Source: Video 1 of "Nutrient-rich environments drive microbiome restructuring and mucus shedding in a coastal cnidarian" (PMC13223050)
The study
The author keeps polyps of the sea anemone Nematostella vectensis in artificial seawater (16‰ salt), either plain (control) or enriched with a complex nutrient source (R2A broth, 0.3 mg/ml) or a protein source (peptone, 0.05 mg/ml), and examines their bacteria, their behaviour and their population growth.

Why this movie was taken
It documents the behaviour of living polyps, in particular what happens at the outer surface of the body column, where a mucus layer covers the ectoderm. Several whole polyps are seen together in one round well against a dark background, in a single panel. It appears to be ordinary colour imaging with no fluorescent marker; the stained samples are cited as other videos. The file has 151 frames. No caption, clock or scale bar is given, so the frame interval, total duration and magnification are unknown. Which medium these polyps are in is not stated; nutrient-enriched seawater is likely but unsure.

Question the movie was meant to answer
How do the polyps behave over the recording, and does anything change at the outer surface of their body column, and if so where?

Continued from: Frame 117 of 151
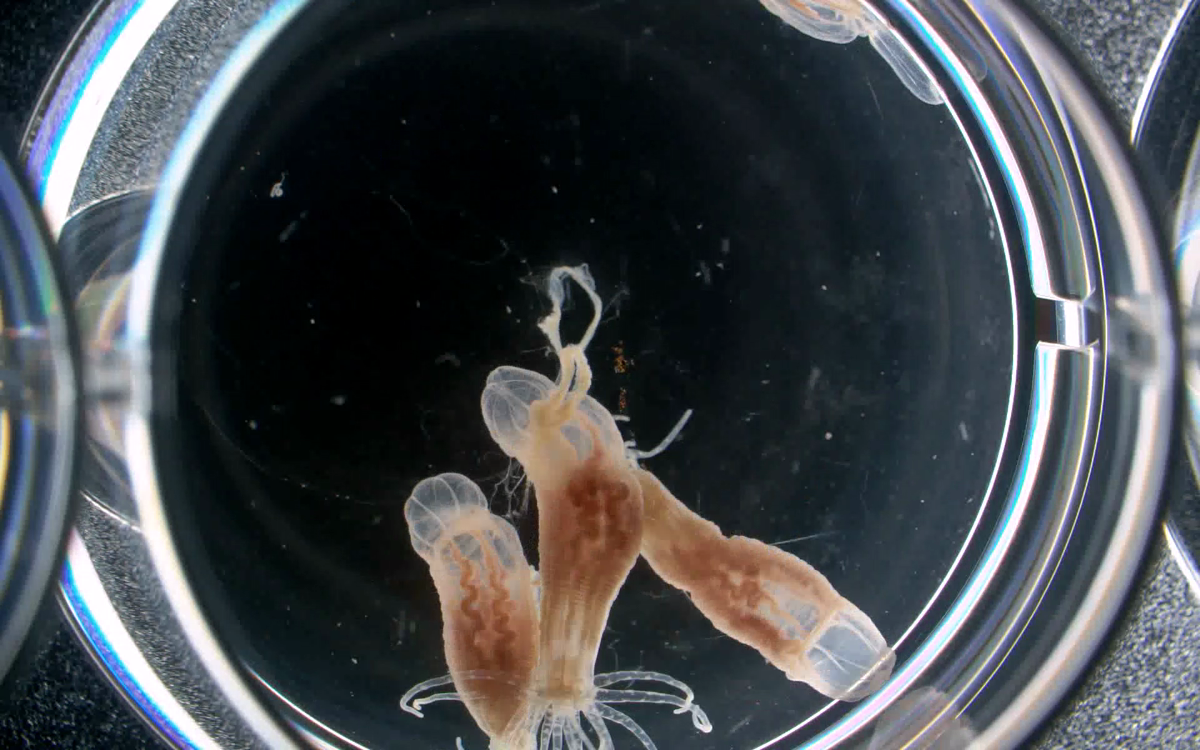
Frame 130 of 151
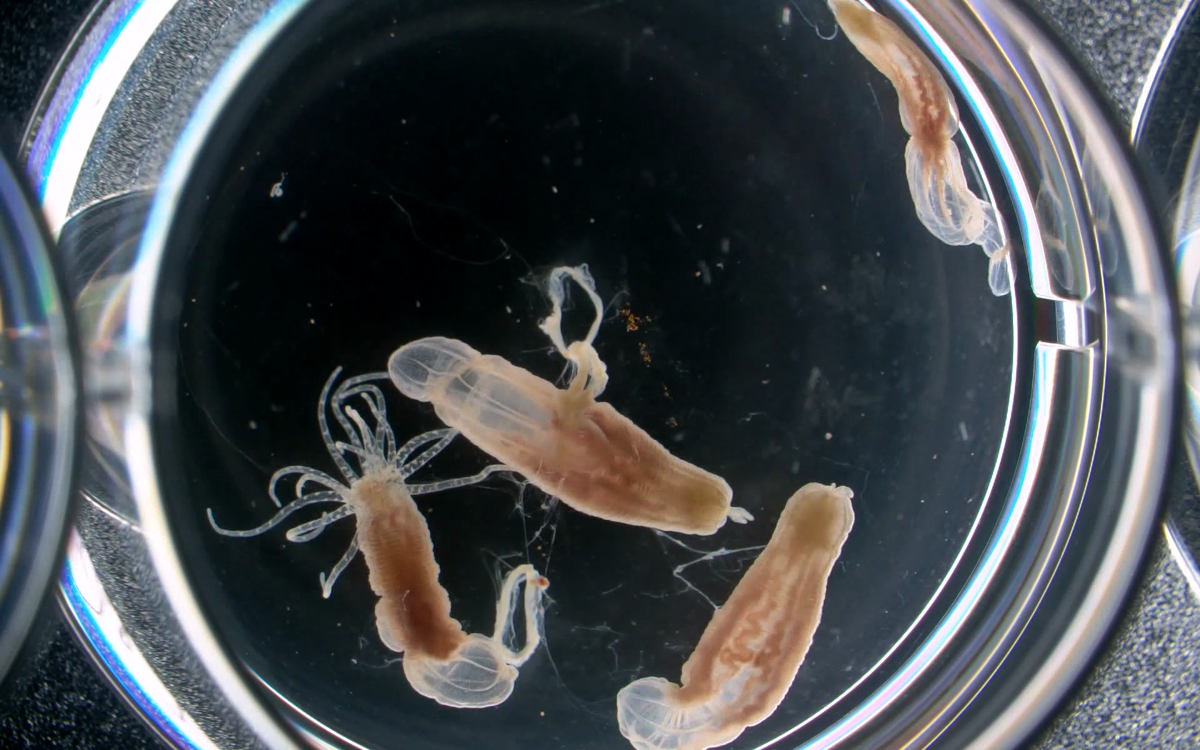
The largest polyp backs foot-first past the old collar chain, which acts as a fixed, flexible tether. Its physa lengthens, pinches, re-expands and forms a small terminal bulb, as peristalsis probably pushes fluid and gut contents toward the foot. The chain's contact shifts from the foot waist to mid-column while its upper loop barely moves. Its small end coil first lies visibly on the column as a pale ring. A curved outline later takes its place, so this is probably the coil itself or a fold beside it; the chain seems draped rather than wrapped around the body, though the hidden side cannot be seen. The polyp's crown then bunches and withdraws, leaving only tips.

The far-side polyp contracts to an egg-shaped mass, reverses end for end, then reopens its crown beneath the largest physa, consistent with longitudinal contraction followed by hydraulic refilling. The well-wall polyp briefly shows short tentacles before closing and swinging away, and the slender polyp re-enters foot-first with several constrictions.

The newest collar is uncovered still intact and hardly moves, even with a foot against it. No new collar is shed, although fine threads, probably mucus, still span the gap beside the well-wall polyp. The brown clump spreads beside the chain instead of following the foot.

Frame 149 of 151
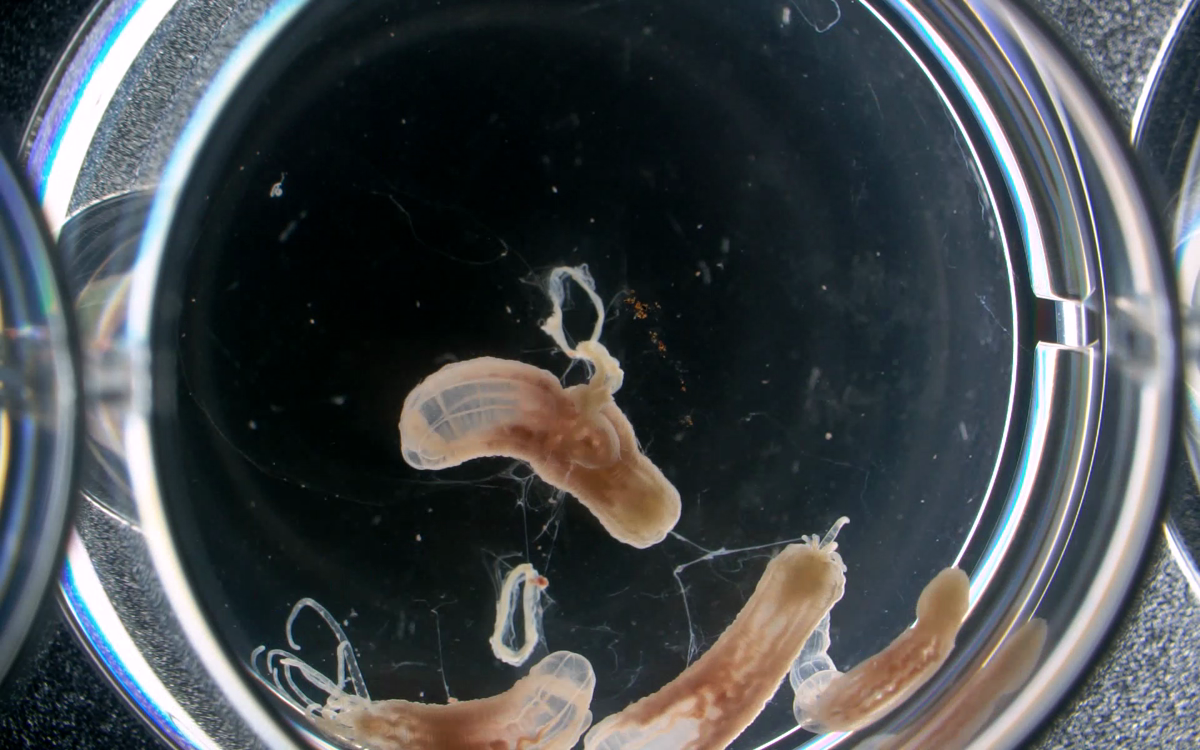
The slender polyp travels foot-first around the well wall with its crown closed. Its physa stretches into a thin, chambered probe, then shortens beside the well-wall polyp's front, as expected if peristalsis advances the foot and longitudinal muscles draw the body after it.

The largest polyp stays against the old collar chain. Its physa waist opens, re-forms as a small terminal bulb, enlarges and opens again, while the shortening column bends and the curved outline at the contact sharpens. It stays near the chain's end, so the coil probably lies there or presses a fold into the wall, but a contraction fold would look similar.

The far-side polyp keeps its crown open as it backs off to the wall. The newest collar, freed from its foot, settles as an intact ring. The well-wall polyp pokes out a few tentacles. A branched thread lies between its front and the largest polyp's, with its branch point fixed while both bodies shift, so it is probably mucus stuck to the well rather than pulled between them.

No further collar is shed. Clear shedding has been confined to the region below the crown, sliding off headward, never from the physa.

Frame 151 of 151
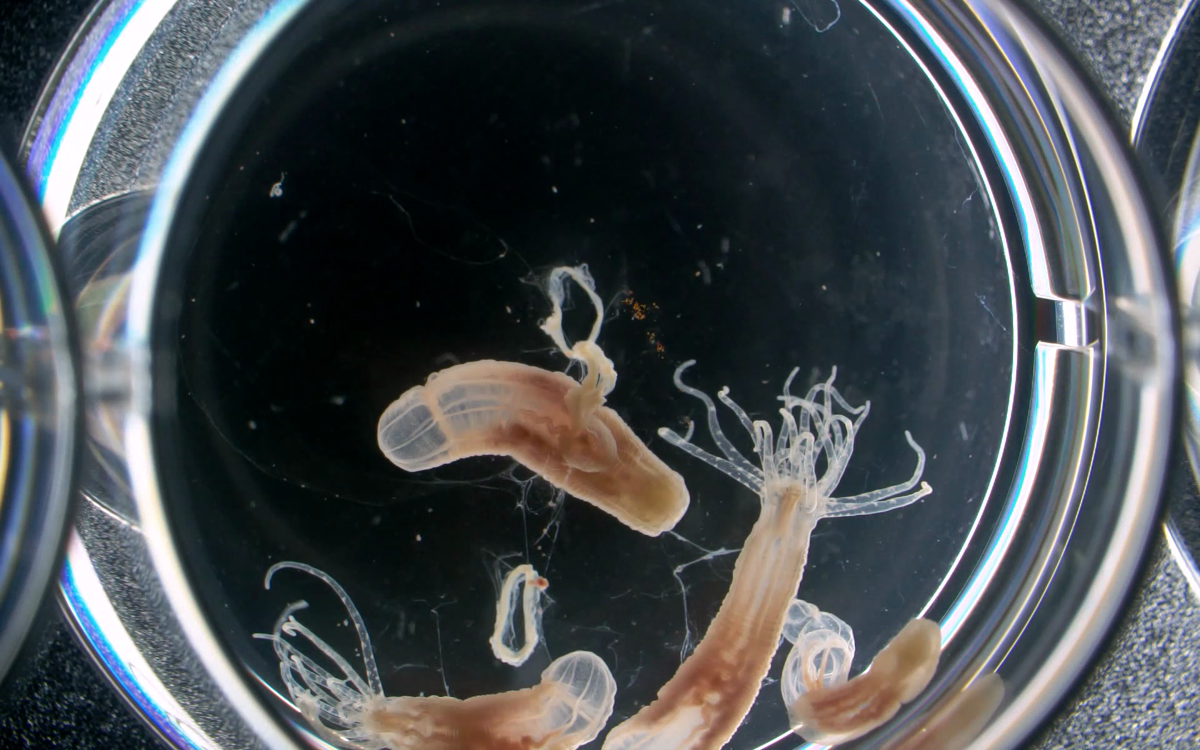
The well-wall polyp returns to a feeding-ready posture: tentacles emerge as an upright bunch, then fan out fully as its column narrows and lengthens. Longitudinal muscles probably relax while circular squeeze drives gut fluid into the hollow tentacles. Faint creases on its neck smooth out as it stretches, so they were probably body-wall wrinkles rather than a new cuff.

The branched thread does not move as this column extends past it, now meeting the flank instead of the crown. This supports the reading that it is stuck to the well and merely crossed by the body.

Peristalsis continues elsewhere. The largest polyp's physa lengthens and pinches off a terminal chamber, the far-side polyp's rounds above a narrowed base, and the slender polyp's extends to a point, then curls into a loop.

The old chain still contacts the largest polyp, and the newest collar remains intact and empty. No further shedding occurs, so the mucus outlasts the bodies that left it.

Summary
*Nematostella* polyps move by pushing gut fluid through a muscular tube. Longitudinal mesentery muscles probably shorten the column and withdraw the crown, while circular muscles narrow the body and drive constrictions along the clear physa. The four polyps start short (frame 1), then extend, each with its own timing (by frame 18). From then on they alternate between open crowns and blunt withdrawal, bend, reverse and creep foot-first, while the physae repeatedly bead and form terminal bulbs. These waists travel and reopen, unlike the sustained pinch of transverse fission (PMC10264993), and no physa comes off.

The surface coat loosens on the column early. Pale lumps face each other at mid-column in frame 1, a band crosses the largest polyp by about frame 6, and a collar peels from the edge polyp at frames 12-13. Empty rings remain after the small polyp (frames 35-36, origin less certain), the neighbour (45-46), the largest (58-59) and the edge polyp (70-71) move away. No clear shedding follows. The rings persist to frame 151, nearly fixed in the well, although the free end of one chain folds and bends against passing bodies.

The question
The movie answers partly. Behaviour is clear: extension, withdrawal, peristalsis and relocation throughout, with no settled posture. The surface also changes: ring-like material separates from the upper to mid column below the tentacles and slips off headward over the bunched crown. Frame 46 shows a cuff between smooth upper and ragged lower column; frames 69 to 71 show the edge polyp's cuff before, during and after shedding. The physa never shows a cuff, and ragged material remains on lower columns.

The study's two stained movies support this. Bright bands lie around mid-column while the physa and tentacles stay dim; in one, a bright ring slips off over the tentacles and remains empty. In the other, the animal pulls its foot out of the ring, so headward release is not the only route. Which stain was used is not known here, so mucus remains likely rather than proven. The movie cannot show whether nutrients cause shedding, because the medium is unstated and there is no control, nor how fast it happens.

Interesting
1. The animal crawls out of its coat rather than throwing it off. The largest polyp's cuff, the neighbour's loop and the newest ring hardly moved (about 1% of the well's width or less in clear views) while bodies slid through or past. Mucus stuck to the floor may act as the anchor. The fixed position is clear; the cause is a guess. Comparing sticky, slick and sandy floors would test it.

2. Shed rings stay intact, stick together and bend without breaking (frames 59-151). The coat may be a cohesive sheet that removes attached bacteria in one piece. Cohesion is clear; a cleaning role is a guess. Sequencing rings and columns before and after shedding, with mucin staining, would test it.

3. Up to four rings, probably one from each polyp, came off by frame 71, then none. The polyps may have lost a coat built up earlier and need time to replace it. Confidence is low, since handling could have triggered shedding. Individually tracked polyps, filmed for days in plain and enriched water, would test this.

4. Three sheddings came with, or one step after, abrupt crown contraction in another polyp (frames 36, 59 and 70), but the neighbour's (45-46) did not, and similar collapses occurred without shedding (24, 50, 94). A shared disturbance may trigger the contraction that frees a collar. Confidence is low. Controlled taps or light pulses, compared with undisturbed wells, would test this.

